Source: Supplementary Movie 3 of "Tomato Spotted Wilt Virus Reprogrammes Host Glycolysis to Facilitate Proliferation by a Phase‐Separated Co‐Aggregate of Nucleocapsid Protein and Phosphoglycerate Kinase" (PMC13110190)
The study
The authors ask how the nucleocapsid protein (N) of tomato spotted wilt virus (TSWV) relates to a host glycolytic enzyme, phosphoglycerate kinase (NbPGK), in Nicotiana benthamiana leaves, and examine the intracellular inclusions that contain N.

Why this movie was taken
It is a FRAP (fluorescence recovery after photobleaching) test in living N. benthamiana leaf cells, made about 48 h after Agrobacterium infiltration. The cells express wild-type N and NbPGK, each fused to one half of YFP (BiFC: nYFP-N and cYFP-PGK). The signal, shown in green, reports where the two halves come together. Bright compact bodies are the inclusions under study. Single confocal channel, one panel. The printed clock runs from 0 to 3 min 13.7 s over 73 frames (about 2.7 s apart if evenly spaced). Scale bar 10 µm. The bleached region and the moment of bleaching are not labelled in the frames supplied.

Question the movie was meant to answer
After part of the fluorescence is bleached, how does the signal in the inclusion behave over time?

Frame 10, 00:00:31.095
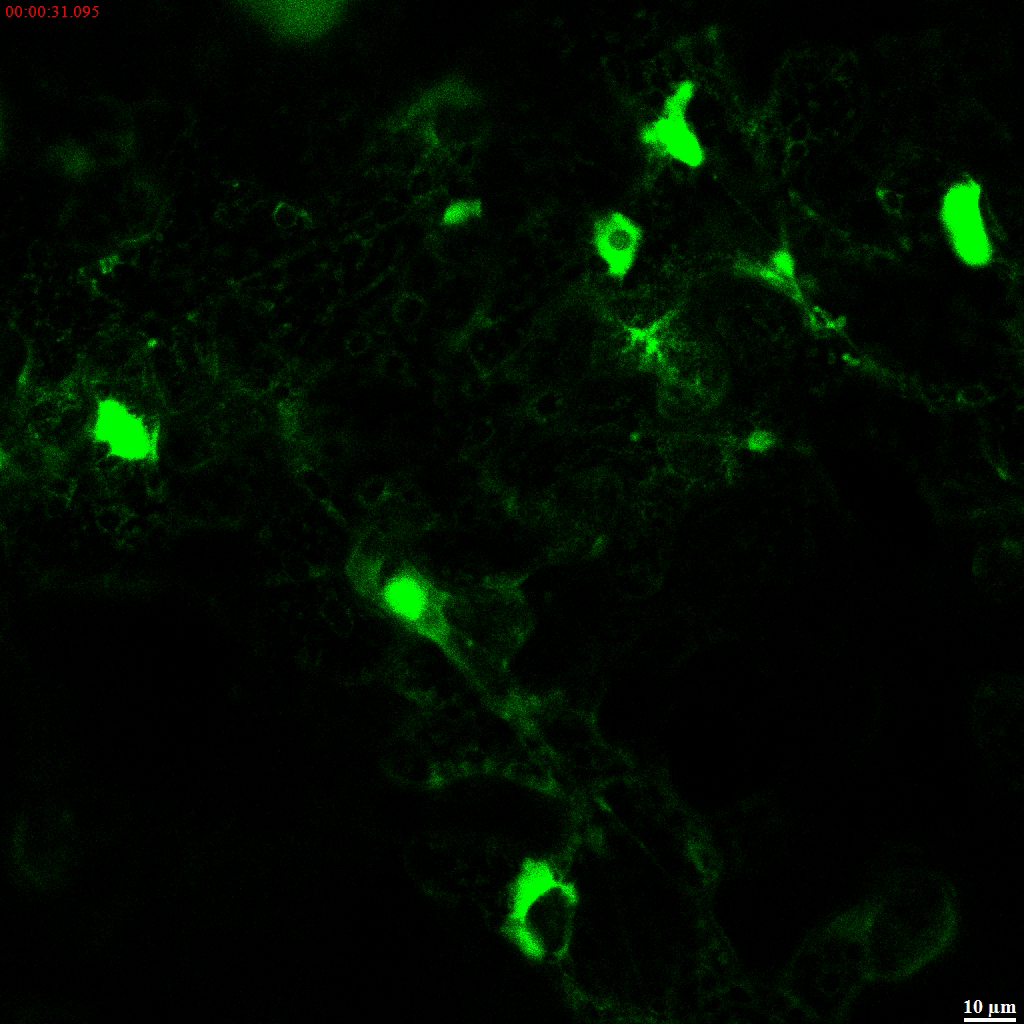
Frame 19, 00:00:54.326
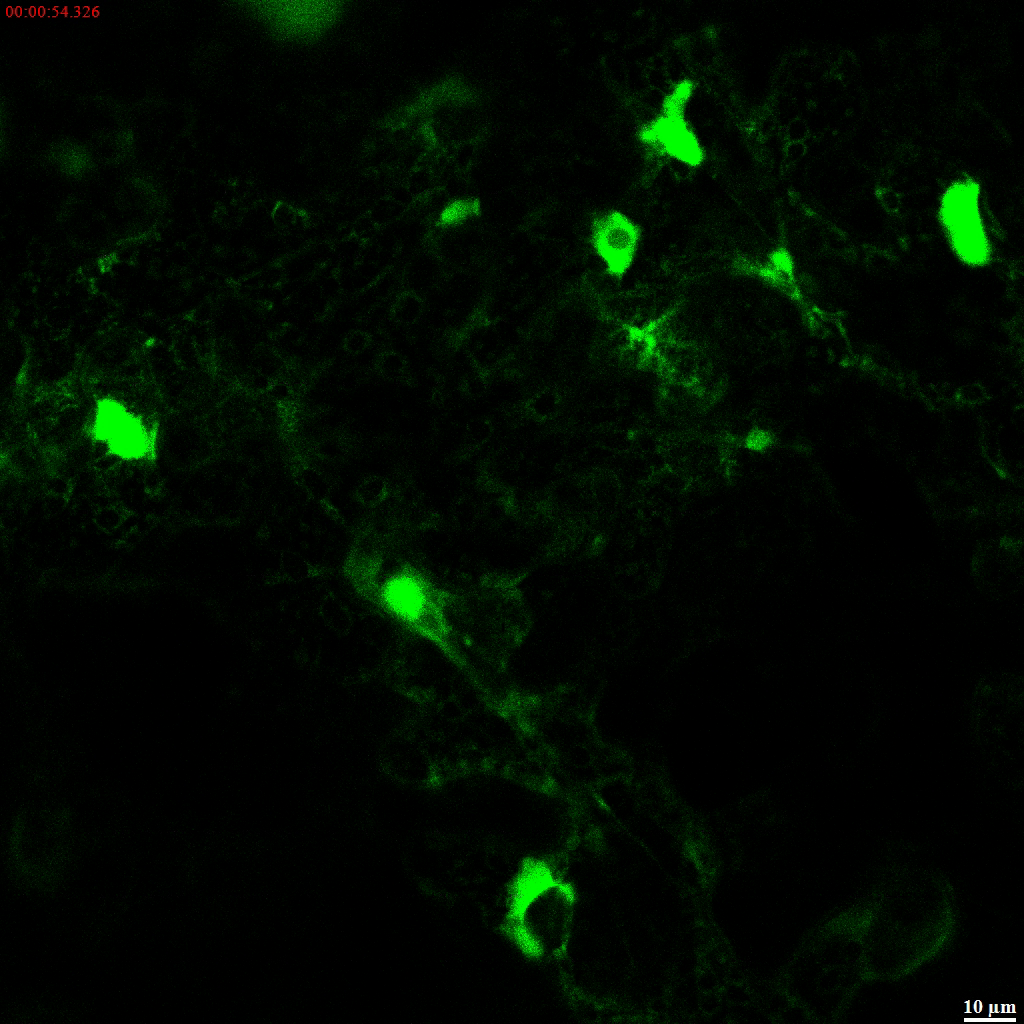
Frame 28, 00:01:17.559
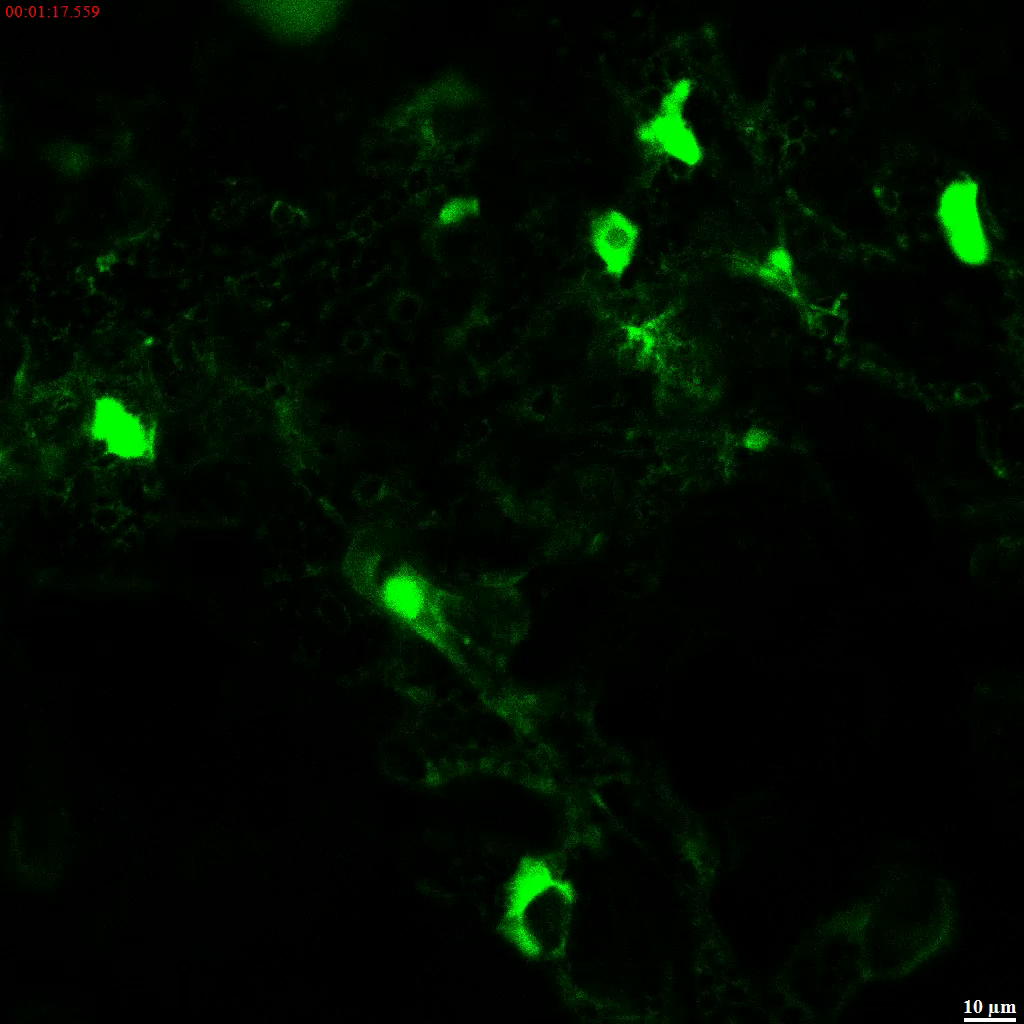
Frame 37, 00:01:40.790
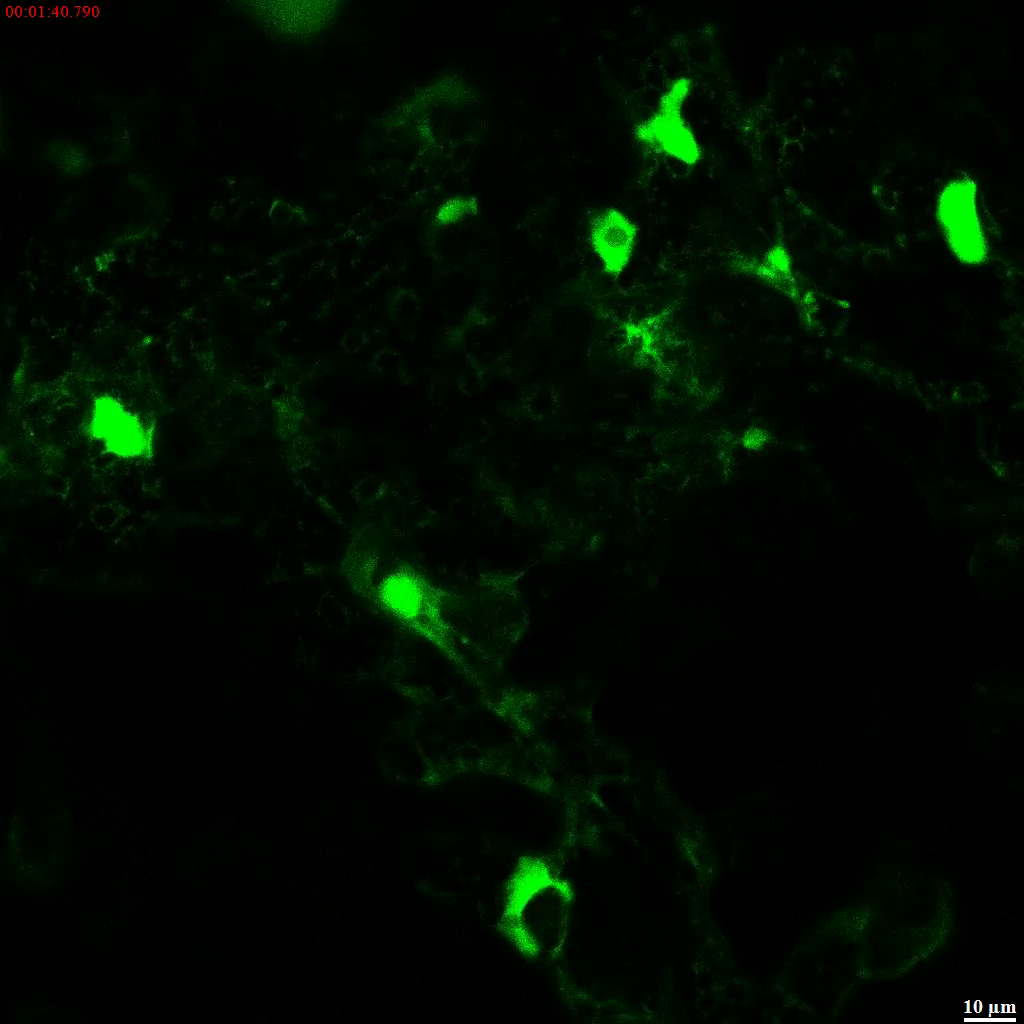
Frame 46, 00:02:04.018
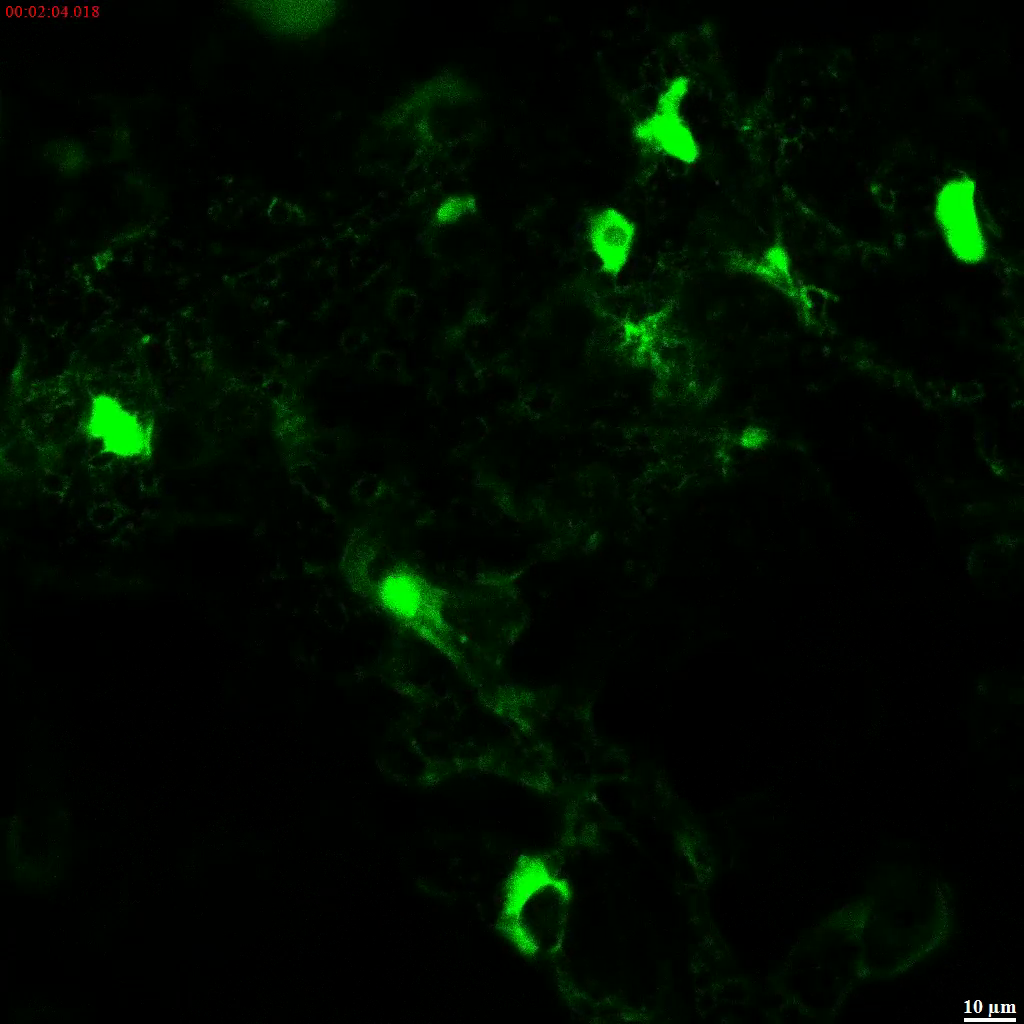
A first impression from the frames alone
The whole bleached inclusion seems to refill, including its rim, so complexes may enter from outside. After bleaching, the body is mottled and dimmer on a flank as well as dark in the zone. By the last frames its rim looks uniformly bright again while the zone also fills. Exchange limited to the inclusion's interior should dim the rim as the centre gains. A gain in both suggests import of bright N-PGK complexes from the cytoplasm or from unbleached depths, newly matured YFP, recovery from a reversible dark state, or a focus change. No bead is seen joining the inclusion, so any import from the cytoplasm would have to be diffuse or below the resolution of this movie.

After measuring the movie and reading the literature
Bleached virus inclusion: no clear rim refill
In one viral protein inclusion, a laser-bleached spot and one dimmed flank partly refill, but the rim ends at about three quarters of its starting brightness and its small late rise is no larger than the change seen across the whole view, so the movie does not show new protein entering from outside.

The question is whether an N-PGK inclusion is resupplied from outside. The clue offered was that its rim, dimmed at the bleach, looked bright again while the centre filled. What cannot be tested comes first: the interior is saturated on display, there is no z-stack or fixed control, and only one inclusion was bleached in this movie.

The dimming is real. The never-clipped rim loses 24% between frames 3 and 4. The zone falls from a clipped 254 to 81 and climbs to 213. An upper-left flank falls from 224 to 149 and returns to 187, a gain that survives 5 of 5 references.

A general rim recovery is not clear. The rim goes from 0.74 of pre-bleach to 0.66 and back to 0.74. Dim cytoplasm dips and returns similarly in 5 of 5 distance bands, and so do 5 of 8 unbleached bodies. Corrected by each body in turn, late/early rim brightness spans 0.81 to 1.16 and exceeds +5% with 3 of 8. Against this reading, those 3 bodies lack the V, and one is the second nearest; a modest gain therefore remains possible. Focus drift is the likely but untested cause. In the N-YFP movie S7 the rim falls while the zone recovers: 0.97 and 0.98 with stable references, 1.33 with one that was itself fading.

The proposed test also lacks power. The bleached zone is about a tenth of the body's area, so depletion of the rim by internal exchange would be smaller than the field change.

The zone fills with a level floor, centre and edge together, in 2 of 2 leaf inclusions. One-rate sideways diffusion predicts a lagging centre, and the S4 droplet does fill from its bright side. Binding and release from a fast pool, refill from depth, focus change, or dark-state recovery would all look level. GFP can recover 6.5-16% with no influx, and uniform recovery is known where mixing outpaces interface exchange.

The source paper shows this inclusion in Fig 1g and plots a recovery curve in Fig 1h, with N-YFP in Fig 7e,f and droplets in Fig 1j,k. I found no rim analysis in the passages read. Half-bleaching already addresses internal versus outside exchange.

Verdict: zone and flank refill are seen; the rim change is mostly indistinguishable from a field-wide change; import is neither shown nor excluded. Unclipped z-stacks, whole-inclusion bleaching and fixed tissue would decide.

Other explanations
Contributors overlap and need not sum to 100%.
1. Import of bright complexes from cytoplasm as a main source (about 15%). FOR: zone fills with a level floor, gains 125, 124, 123, 123 from centre to edge by frames 69-73; nearly level in S7 too (83, 97, 94, 88). AGAINST: no consistent corrected rim gain; level filling has other causes. Total signal untestable.
2. One-rate sideways diffusion from the ring as the main zone refill (about 5%). Predicted centre/edge gains at mean gain 60: 45/71 (plateau 230) or 15/110 (plateau 425); observed 61/59. At late times with the low plateau the model also becomes level (120/114 at gain 120), so only early and middle times discriminate. It is a 2D model on display values. Positive control, 1 of 1: the S4 droplet fills from its bright side. Fast free diffusion with slow unbinding would look level, so internal exchange is not excluded.
3. Refill from depth or less-bleached layers drifting into focus, as a substantial part of the zone gain (about 30%). FOR: level fill; faster zone rise after about frame 50 as the field re-brightens. AGAINST: the zone gains 1.93-2.38-fold with 5 of 5 references, and rises while the field falls.
4. Reversible dark state, mainly early (about 25%). FOR: 81 to 110 in 13 s; 6.5-16% recovery without influx in published GFP controls. No control here.
5. YFP maturation in 3 min (about 3%, background knowledge).

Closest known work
Nearest: PMC13110190 (passages and figures opened): same movie and zone recovery; differs in having no rim or field correction that I found.
PMC9758202 (passages opened): half-bleaching tells internal mixing from outside exchange by the dip in the unbleached half. Same question; here clipping hides any dip and the bleach is a central spot.
PMC11424094 (passages opened): uniform recovery when internal mixing is fast relative to interface exchange. Similar level fill, but here the zone border stays visible, which argues against fast mixing.
PMC4169462 (passages opened): photoswitching gives false fast recovery and an over-wide bleach profile; GFP rather than split YFP.
PMC4446327, PMC3415426 (search results only): FRAP normalisation and fading.
Left as new: only the check that this movie's rim gain is not distinguishable from field change, and the level zone fill in two inclusions.

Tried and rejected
- First crop missed the inclusion; redone in a check.
- First S7/S4 run printed nothing and centred on the wrong S7 body; redone.
- Whole-body sum (540k, 397k, 469k) rejected as import evidence: clipped and uncorrected.
- Sector rim ratios (0.77-1.46): top gains, right loses; consistent with shape or registration change, though a local top gain is not excluded.
- Treating the loss outside the body wholly as local spill: rejected, about 5% is field-wide.
- S4 rim not used: droplet wholly dimmed and moving.
- A single reference correction rejected: the 8 bodies differ.

